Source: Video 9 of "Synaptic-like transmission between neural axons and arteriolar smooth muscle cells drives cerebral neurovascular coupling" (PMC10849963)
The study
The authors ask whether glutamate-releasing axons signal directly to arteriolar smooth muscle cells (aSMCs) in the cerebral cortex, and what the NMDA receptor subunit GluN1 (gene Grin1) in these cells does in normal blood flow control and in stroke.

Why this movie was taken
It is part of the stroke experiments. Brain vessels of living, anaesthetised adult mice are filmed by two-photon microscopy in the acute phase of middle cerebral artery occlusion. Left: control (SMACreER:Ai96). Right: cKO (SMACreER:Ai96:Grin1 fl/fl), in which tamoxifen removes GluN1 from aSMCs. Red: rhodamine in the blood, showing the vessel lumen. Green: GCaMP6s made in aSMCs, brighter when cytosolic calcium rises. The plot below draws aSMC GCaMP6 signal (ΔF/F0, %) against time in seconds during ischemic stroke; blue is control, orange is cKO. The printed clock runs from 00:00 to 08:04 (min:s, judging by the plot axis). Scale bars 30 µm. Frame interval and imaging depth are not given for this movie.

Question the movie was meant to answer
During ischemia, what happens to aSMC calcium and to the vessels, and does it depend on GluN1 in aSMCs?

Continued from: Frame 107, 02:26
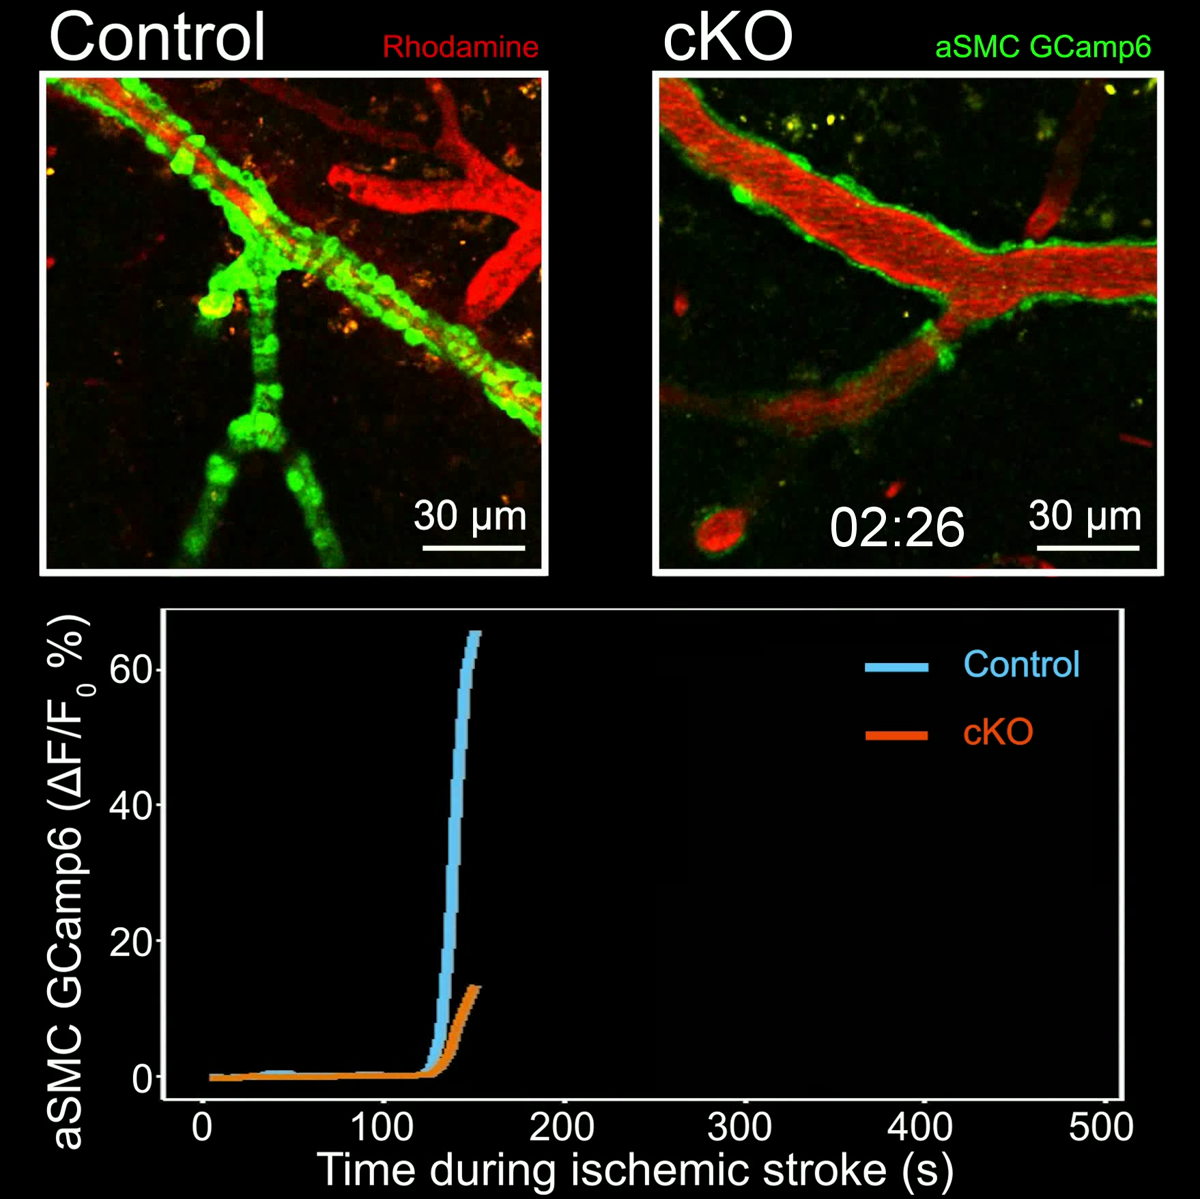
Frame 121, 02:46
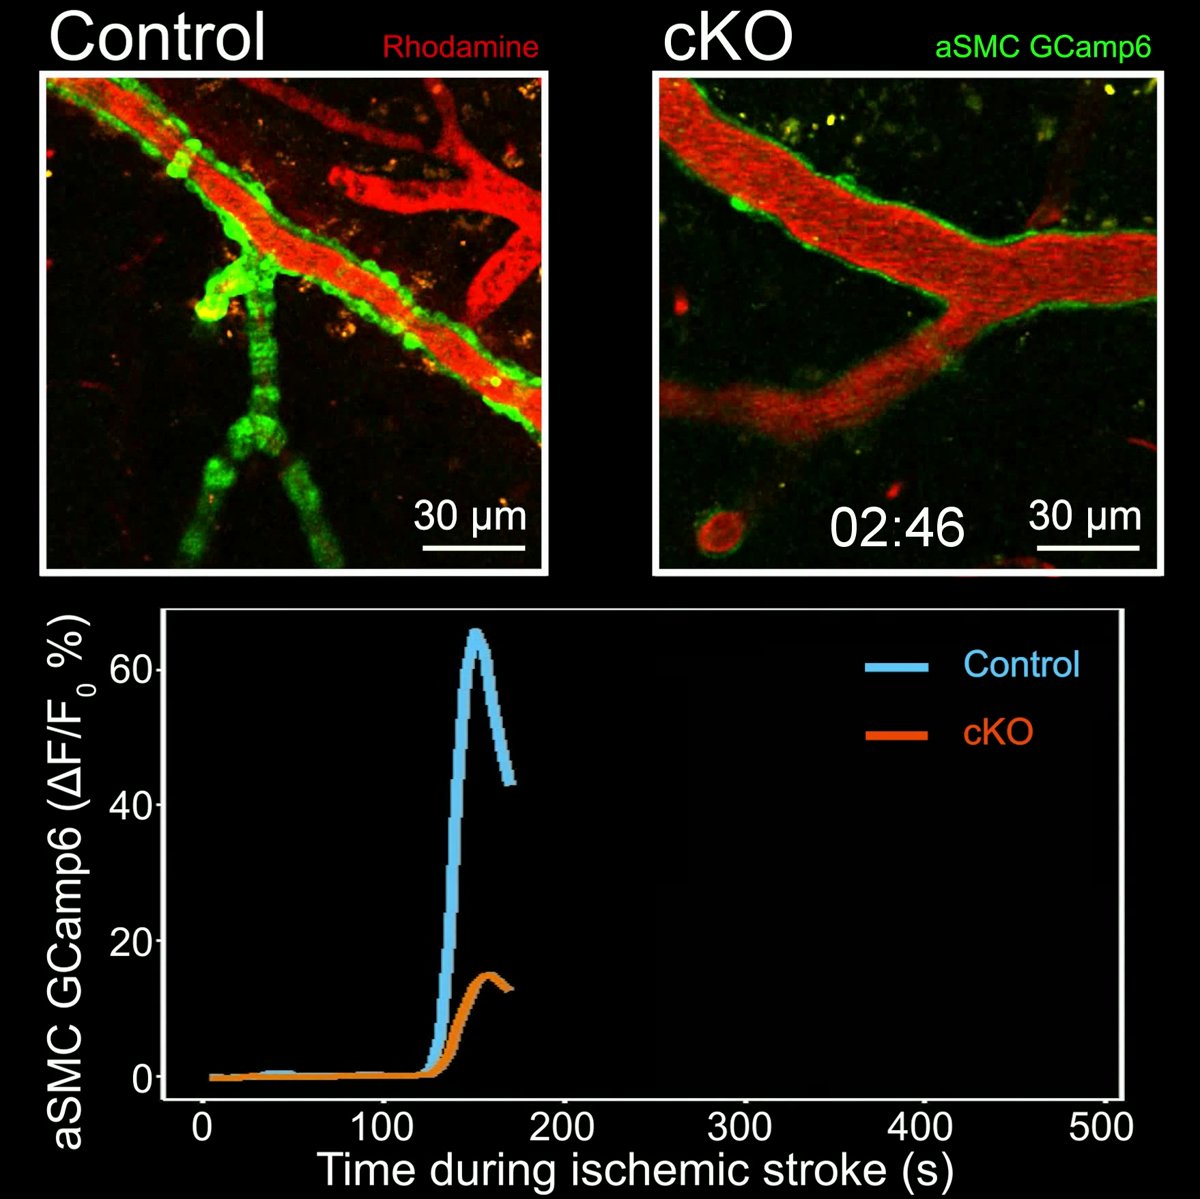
Calcium has passed its peak, and the muscle is beginning to let go. Both trunks are narrowest near 02:29-02:32: control is a thread of only a few micrometres, while cKO still has about 13.5 µm, just over half its starting width. Control GCaMP6s crests near 65% at about 150 s and falls to about 43%. The control lumen begins to widen by about 02:35, clearest at first alongside the neighbouring vessel, and by 02:46 a continuous plasma column 8-10 µm wide has returned. Relaxation after the calcium peak is what myosin dephosphorylation would produce once pumps clear calcium, while intraluminal pressure probably helps push the wall open. The trigger may also be waning as extracellular potassium and glutamate are cleared, but neither is measured here.

Recovery is uneven: the control trunk is at only about 30-40% of its starting width, and its branches still show bright muscle bands and almost no rhodamine, so downstream supply probably remains restricted.

In cKO, GCaMP6s peaks slightly later, near 15%, and slips to 13%. The trunk nevertheless rebounds to 19-20 µm, about three-quarters of its start and half of what it lost, the branch mouth widens and the branch's far end refills. A small focus shift may contribute, because a nearby vessel dims. Without GluN1 the calcium rise stayed small and lumen recovery is already faster.

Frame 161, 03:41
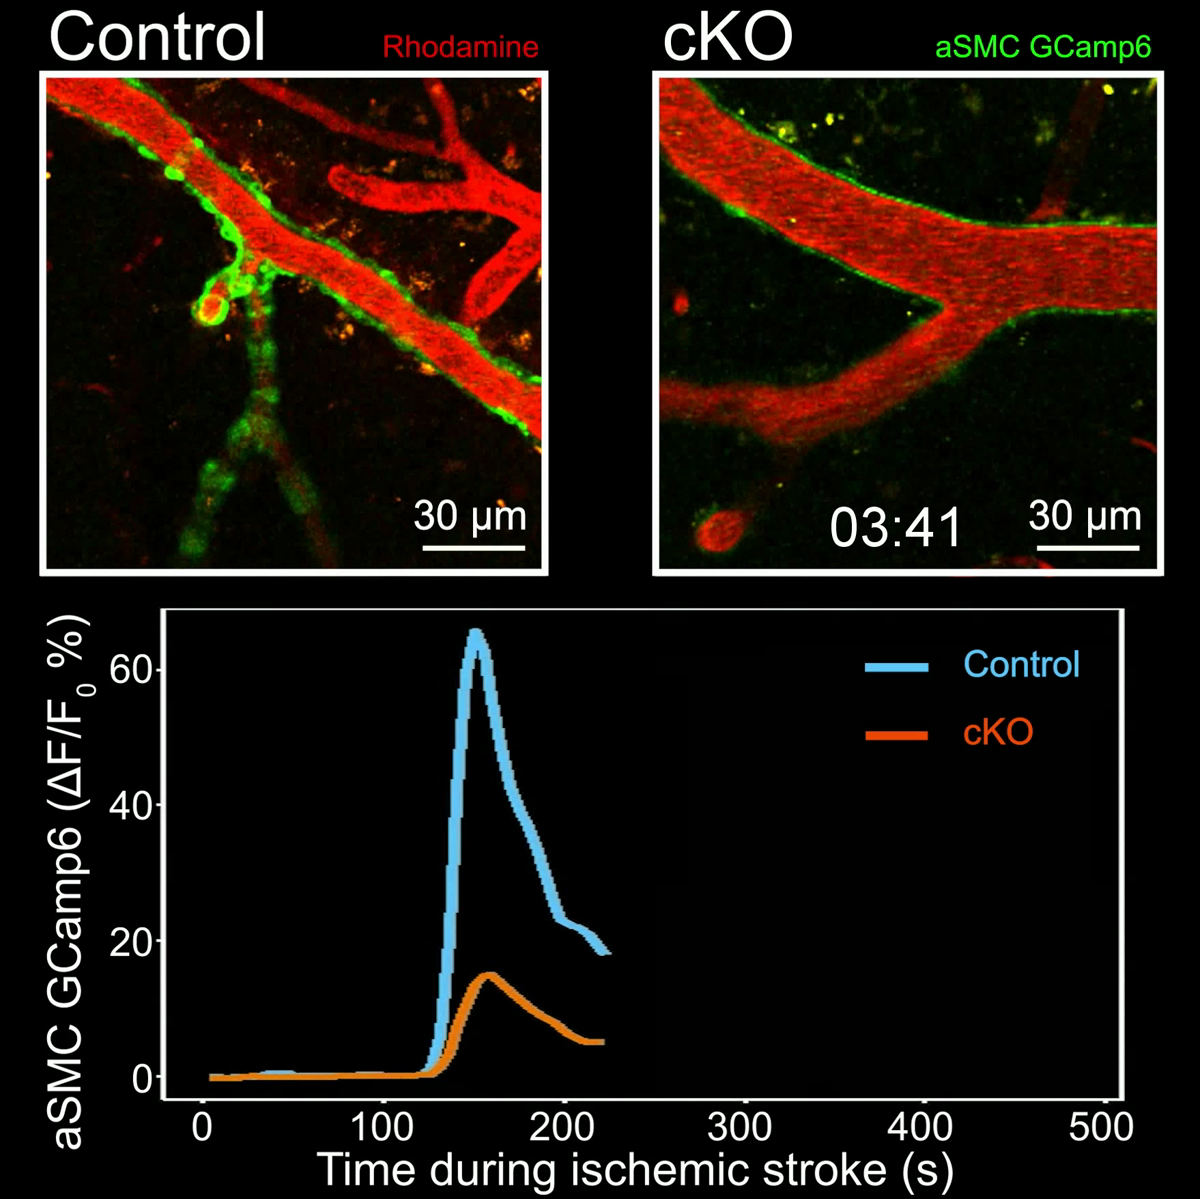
The smooth muscle keeps clearing calcium, and the control vessels reopen slowly from the trunk into the branches. Control GCaMP6s falls from about 43% to 18%, slowing after about 200 s, as the trunk widens to about 12 µm, half its starting width, and its beaded muscle cells flatten. The side vessel regains a plasma core by about 03:13. Rhodamine then becomes clearer in the stem branch and, by 03:41, faintly in one daughter, while the other keeps bright muscle bands and little plasma. Trunk reopening probably restores pressure that helps distend relaxing branches, but returning plasma does not prove red-cell flow.

In cKO, calcium falls to about 5% and levels off near 210 s; the trunk widens to 22-24 µm, about 90% of its start, and the branch mouth opens further. Both signals halve from their peaks in roughly 35-40 s, so GluN1 loss seems to reduce calcium gain more than slow or speed its removal, probably by pumps and exchangers.

The lumens recover far less alike than the traces. The cKO trunk had regained half of its lost width by about 02:46, whereas the control trunk has still not done so. Higher residual calcium, slower release of contraction after deep closure, or low inflow pressure could hold the control vessel narrow.

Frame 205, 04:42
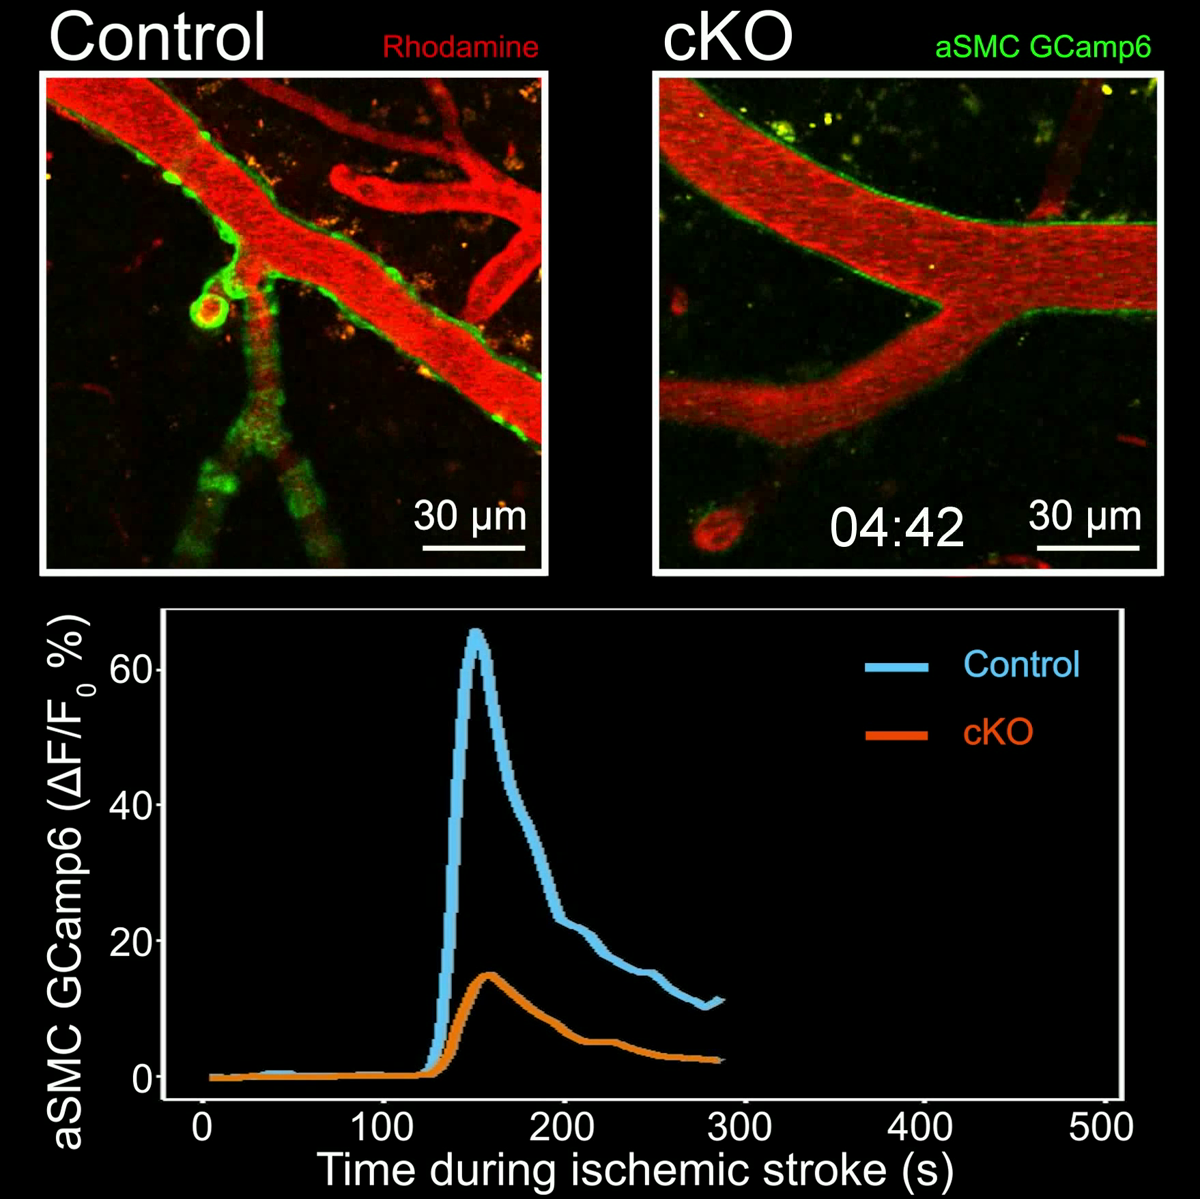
The smooth muscle is in a slow tail of recovery: the control trunk keeps relaxing while its smaller branches still hold calcium. Control GCaMP6s falls from 18% to about 11% and cKO from 5% to about 2.5%, more slowly than just after the peak. Each now keeps roughly one-sixth of its own peak, which supports GluN1 setting the size of the rise more than the rate of removal. The tail may reflect residual calcium entry or limited ATP for pumps; neither is measured.

The control trunk regains half of its lost width only between about 03:45 and 04:10, some 75-100 s after its narrowest point, compared with about 15 s in cKO. By 04:42 it is at about two-thirds to three-quarters of its starting width and its muscle beads flatten, while rhodamine strengthens in the stem branch. The side vessel keeps its bright muscle ring. Bands in one daughter brighten from about 04:02 even as the average falls, then flare again while the other daughter stays steady, so calcium probably rises locally there. Both daughters still carry little plasma, so downstream recovery lags the trunk.

The cKO trunk is at about 95% of its start and its branch is still refilling slowly. The final control upturn, about 1%, is too small to call a new event.

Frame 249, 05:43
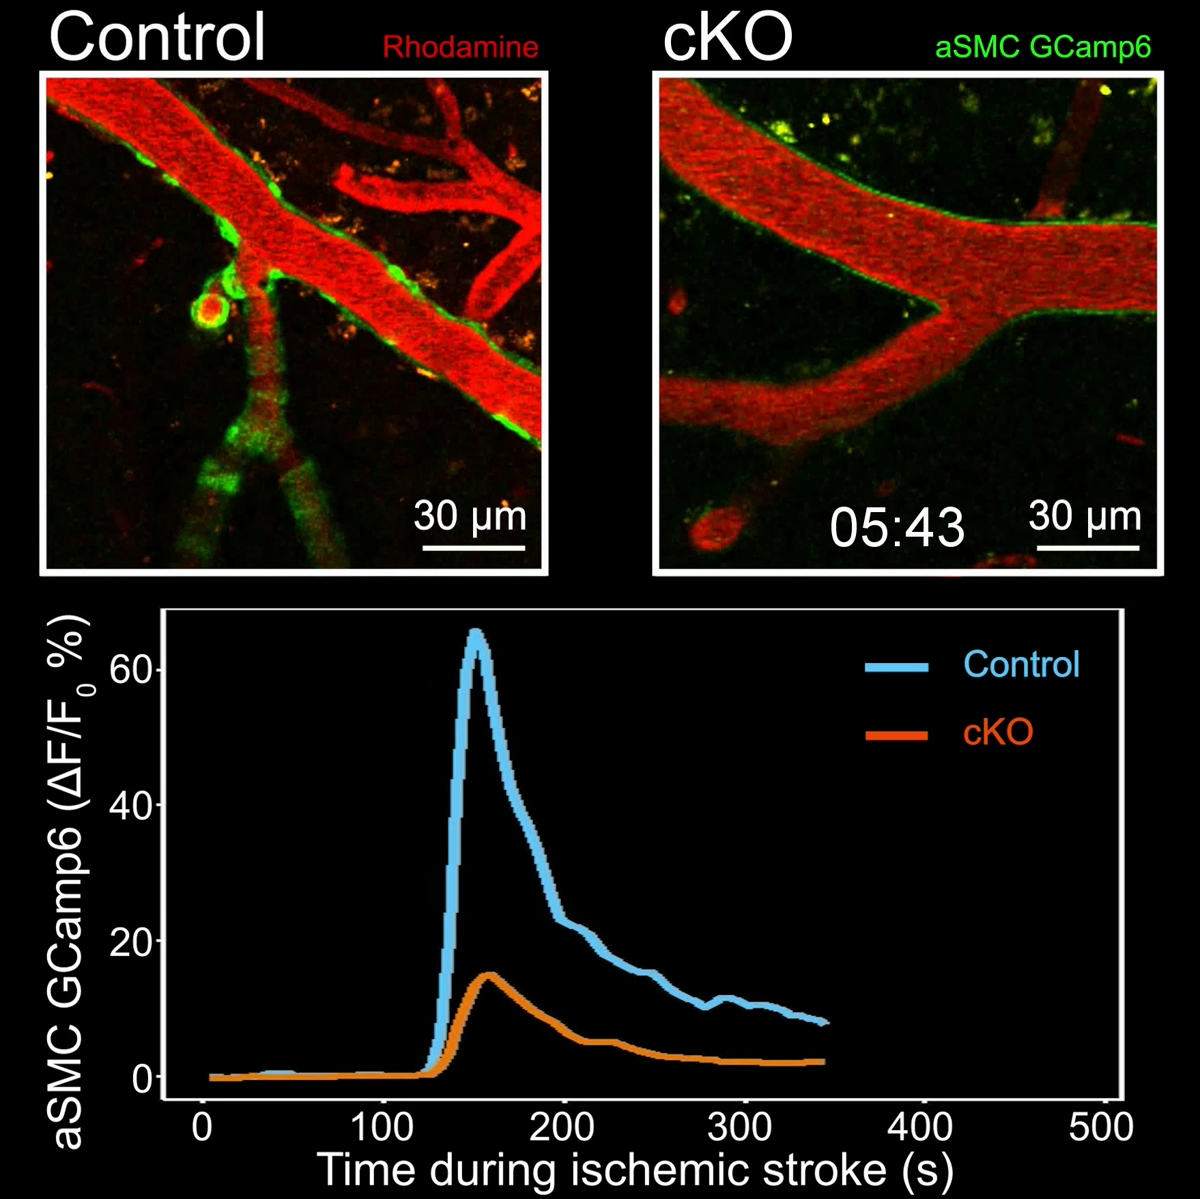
The smooth muscle continues its slow return toward rest, with no second contraction wave in either mouse. Control GCaMP6s slips from about 11% to 8%, and the late upturn noted before peaked just below 12% and faded, so it did not start a new event. The cKO signal has almost flattened near 2%. Each now retains roughly one-eighth of its own peak, which still fits GluN1 mainly setting the size of the rise.

The control trunk gains only a little and remains about 20-25% narrower than at the start. Single muscle cells along its wall and in one daughter branch brighten and dim out of step, including a strong flare near 05:37. The other daughter does not flare with it, so local calcium events superimposed on the declining average are more likely than a focus shift. The trunk stays open, so these local signals do not reproduce the earlier coordinated constriction.

The side vessel keeps its muscle ring and plasma core, while both daughters still carry little rhodamine. Downstream recovery has therefore nearly stalled, whereas the cKO trunk is back to about 95% of its starting width.

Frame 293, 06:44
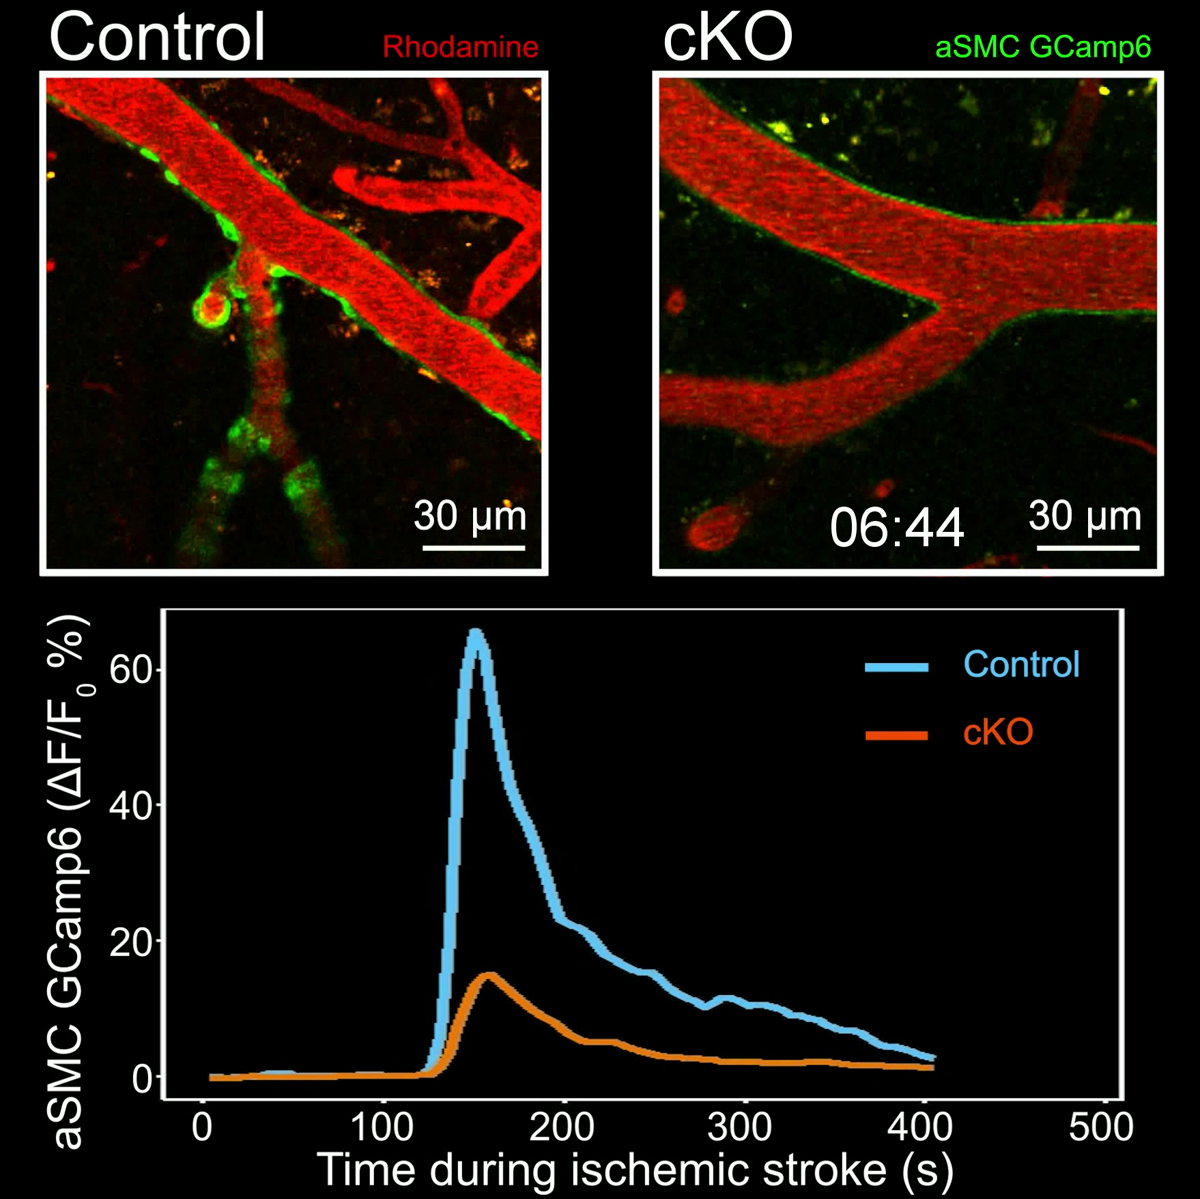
The averaged calcium signal is now close to its starting level in both mice. Control GCaMP6s resumes a steady fall from about 8% to 3%, while cKO drifts from 2% to just over 1%, so the large genotype difference at the peak has nearly gone from the traces. Control now keeps about one-twentieth of its peak and cKO about one-tenth, so the proportional match noted earlier no longer holds. Values this near zero are too sensitive to baseline drift to show a difference in calcium removal, but control muscle can clearly clear most of its larger load.

The vessel in view is less recovered than its average. The control trunk stays about 20-25% narrower than at the start, and muscle of the side vessel and daughters is still several times brighter than before the event; where the trace was measured is not stated. Along the trunk several bright cells fade, yet a band in one daughter dims and then brightens again by 06:44, alone, which favours intermittent local calcium release or entry. Both daughters still carry little rhodamine, so downstream refilling has not kept pace with average calcium recovery; persistent tone or low inflow could explain this. The cKO trunk is back near its starting width and steady.

